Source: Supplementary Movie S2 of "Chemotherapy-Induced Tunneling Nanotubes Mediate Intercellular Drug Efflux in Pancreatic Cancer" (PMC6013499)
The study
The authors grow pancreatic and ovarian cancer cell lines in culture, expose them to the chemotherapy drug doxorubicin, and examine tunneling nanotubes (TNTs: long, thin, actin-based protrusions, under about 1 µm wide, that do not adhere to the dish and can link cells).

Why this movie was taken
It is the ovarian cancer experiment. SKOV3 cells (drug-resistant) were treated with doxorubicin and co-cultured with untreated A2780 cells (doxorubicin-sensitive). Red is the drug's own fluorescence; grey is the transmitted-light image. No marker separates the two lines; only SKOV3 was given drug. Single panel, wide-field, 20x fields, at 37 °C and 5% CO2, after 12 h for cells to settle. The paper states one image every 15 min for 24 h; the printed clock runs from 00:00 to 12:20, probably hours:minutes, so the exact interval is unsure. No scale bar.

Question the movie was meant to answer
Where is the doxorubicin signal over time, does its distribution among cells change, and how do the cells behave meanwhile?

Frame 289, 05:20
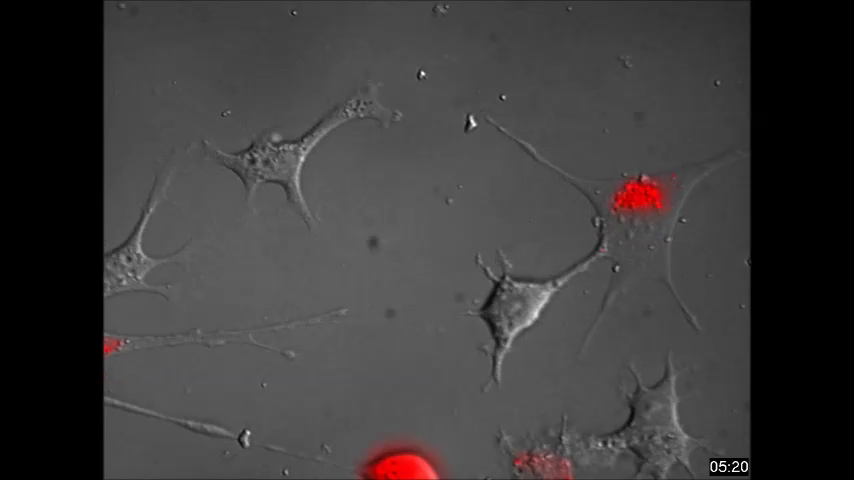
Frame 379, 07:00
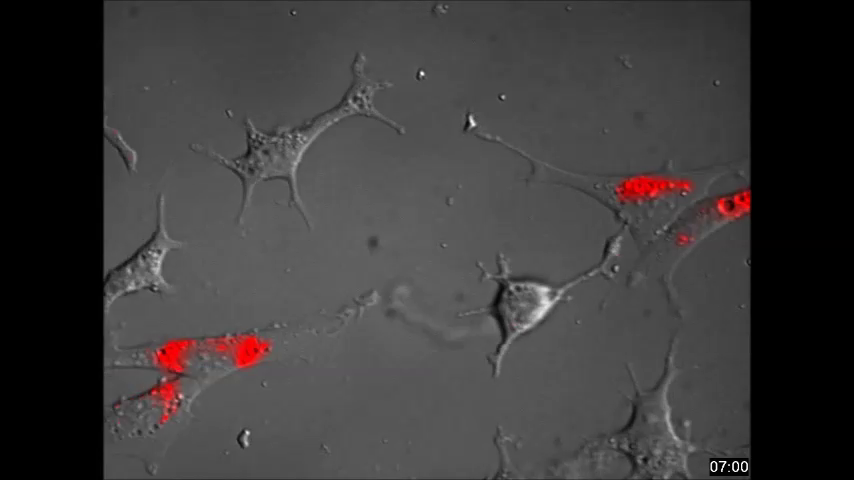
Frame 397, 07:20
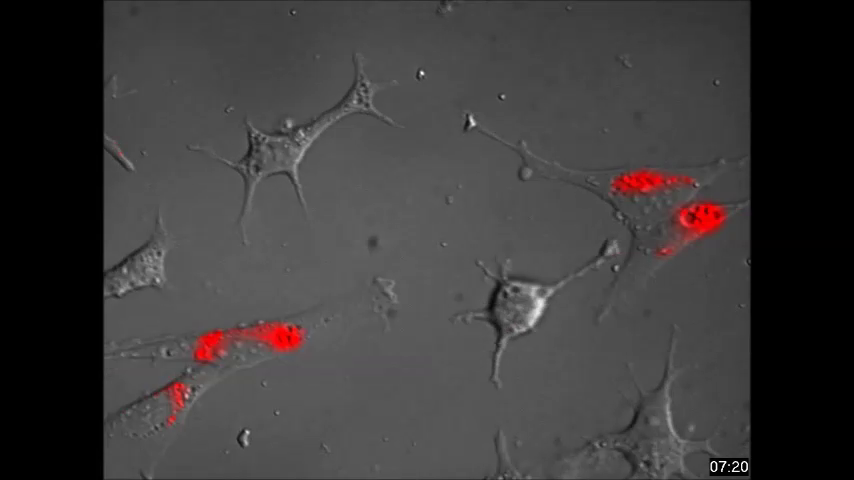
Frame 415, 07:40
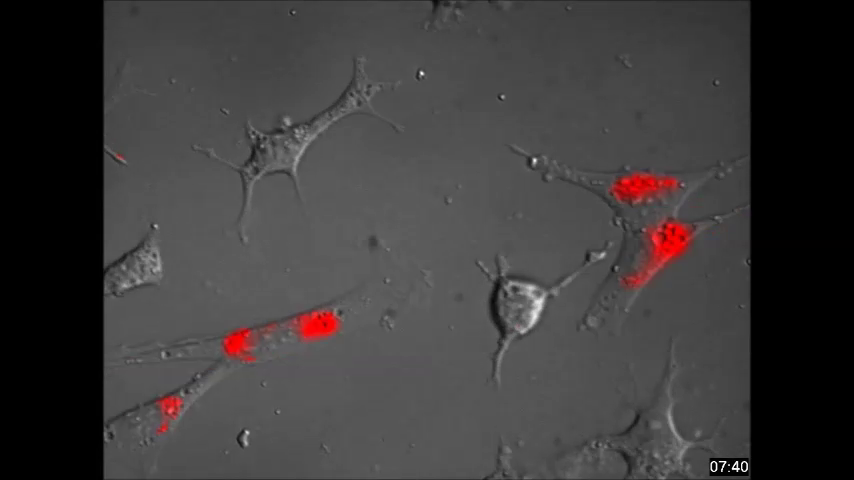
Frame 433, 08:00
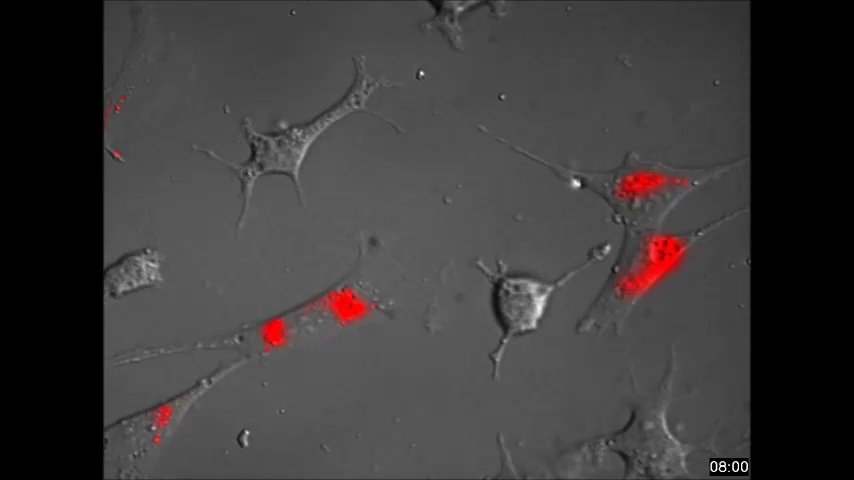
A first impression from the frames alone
Doxorubicin-positive spot appears in an unlabelled cell during contact, outlasts the junction, and precedes death. Seen: puncta sit at the junction from 05:20. From 05:40 a separate punctum lies in the previously dark body, and I could follow it until 08:40. The arm detaches by 07:20, and the cell blebs at 09:40 and balloons at 10:00. Known: drug-laden vesicles can pass between cells through nanotubes, contact or shed vesicles. Inference: this is the best candidate in the movie for drug transfer followed by death of a sensitive cell. Weak points: no crossing is seen, the neighbour's signal also expands at 05:40, and dying cells can become autofluorescent.

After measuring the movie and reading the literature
Drug spot in dying cell: already published
A small drug-coloured spot really does appear in one of four undosed-looking cells while it touches a drug-loaded cell, and that cell dies about twelve images later, but the paper already reports this event and the movie cannot show that the spot crossed the bridge or caused the death.

The first reader saw correctly, in one cell. Of four unlabelled cells, 1 gains a clear red spot and 2 die. What cannot be tested here comes first: the display is thresholded, the lines are unmarked, images are too sparse to catch a crossing, and there is no undosed-partner control.

The movie contains 38 images. The central cell's body shows no red in 15 of 15 images from 00:40 to 05:20. A spot appears at 05:40, stays strong for three images, falls about sixfold by 06:40 and leaves a barely detectable remnant to 08:40. It lies inside the outline and is stable within each hold. Junction puncta begin at 04:40, before the reader's 05:20, and a dot stays on or beside the arm tip as it parts at 06:40-07:20. The cell blebs at 09:40 and balloons at 10:00.

The best reading, at about even odds, is that some drug-positive material passed by contact. No granule is seen in the arm shaft, and the spot arrives in one step on the far side of the body. The neighbour's red area nearly doubles in the same images, so display or focus may shape the time course. It is unlikely to explain everything: with similar neighbour area, the spot is present at 06:40 and absent at 05:00 and 05:20. Shed vesicles or debris remain open. Dying-cell autofluorescence fits poorly, because red disappears before blebbing.

The step from spot to death is weaker. The left unlabelled cell dies first, by 08:40, with only a trace of red at compression level. The upper-left cell has a similar trace at 11:40 and looks intact two images later; the lower-right cell has none and looks intact at the end. One event with a clear spot cannot establish cause.

The observation is not new. The source paper describes this pair as transfer of doxorubicin granules by a TNT with death within three hours, labels the cells in Fig. 5B, and calls it preliminary in the legend. Fig. 4 and Supplementary Fig. 6 concern pancreatic cells. Twelve images separate spot and blebbing: three hours at 15 min, four by the printed clock. Movie S1 repeats a moving bead but not the death, 0 of 1. An earlier leukaemia study showed daunorubicin in nanotubes. What remains is a caution: the causal claim is stronger than this movie can bear.

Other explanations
1. Unmasking: material was already inside and rose above the display threshold as red brightened or focus shifted. For: spot peak and neighbour expansion share 05:40-06:20; a trace spot shows in the left cell in the same window; earlier apposition allows earlier uptake. Against: the matched-area comparison above; no spot in the upper-left or lower-right cell in that window. About 0.15 as the whole explanation; likely shapes the time course.
2. Uptake of shed vesicles, debris or drug from medium without a bridge. For: drug-positive debris-like cell nearby at the bottom; one-step arrival away from the arm. Against: junction puncta precede it. About 0.2; not excluded.
3. Autofluorescence of a stressed cell. For: the cell later dies. Against: red falls as death nears and is 0 at 09:00-09:20 and in the blebbing image. About 0.1.
4. Codec artefact: rejected for the central spot (stable in holds, seen in consecutive images, moves with the cell); plausible for the left and upper-left traces.
Death rivals: drug in solution, low-density or imaging stress, or death already under way; none tested.

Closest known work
PMC6013499 (source, opened in passages): same event, same cells, same claim. Nothing is left as new in the observation; what differs is only my caution about cause and display.
PMC5352373 (opened in passages): daunorubicin in tubes joining AML cells; same drug class and route; no sensitive-recipient death in the passages read.
PMC5190014 (opened in passages): TNTs in SKOV3/A2780 co-culture; same cell pair, no drug transfer in the passages read.
PMC13399049 (opened in passages): review repeating the source's ovarian claim.
PMC5542171 (abstract opening only): lysosomal exocytosis of anticancer drugs, relevant to the shed-material rival.

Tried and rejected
Codec flicker as the central spot: rejected. Field-wide background rise: median red excess 0, but thresholding makes this test blind to raw background. Focus jump: transmitted-light sharpness drifts 13.0, 12.0, 12.4, 11.5 over 05:20-06:20, no large break; this does not exclude a shift in the red channel. Neighbour red sharpness changes little (0.30-0.31 to 0.27-0.28). My first cell boxes cut off part of the left and central cells; remade in a check. The first draft's statement that the surviving cells show no red was too strong: the upper-left cell has a trace at 11:40. The neighbour measure at 09:20 failed and was not used. The left trace could be read as supporting spot-then-death in 2 of 2 deaths, but at this strength codec streaks also occur. Searches on autofluorescence and bystander killing gave no closer match.

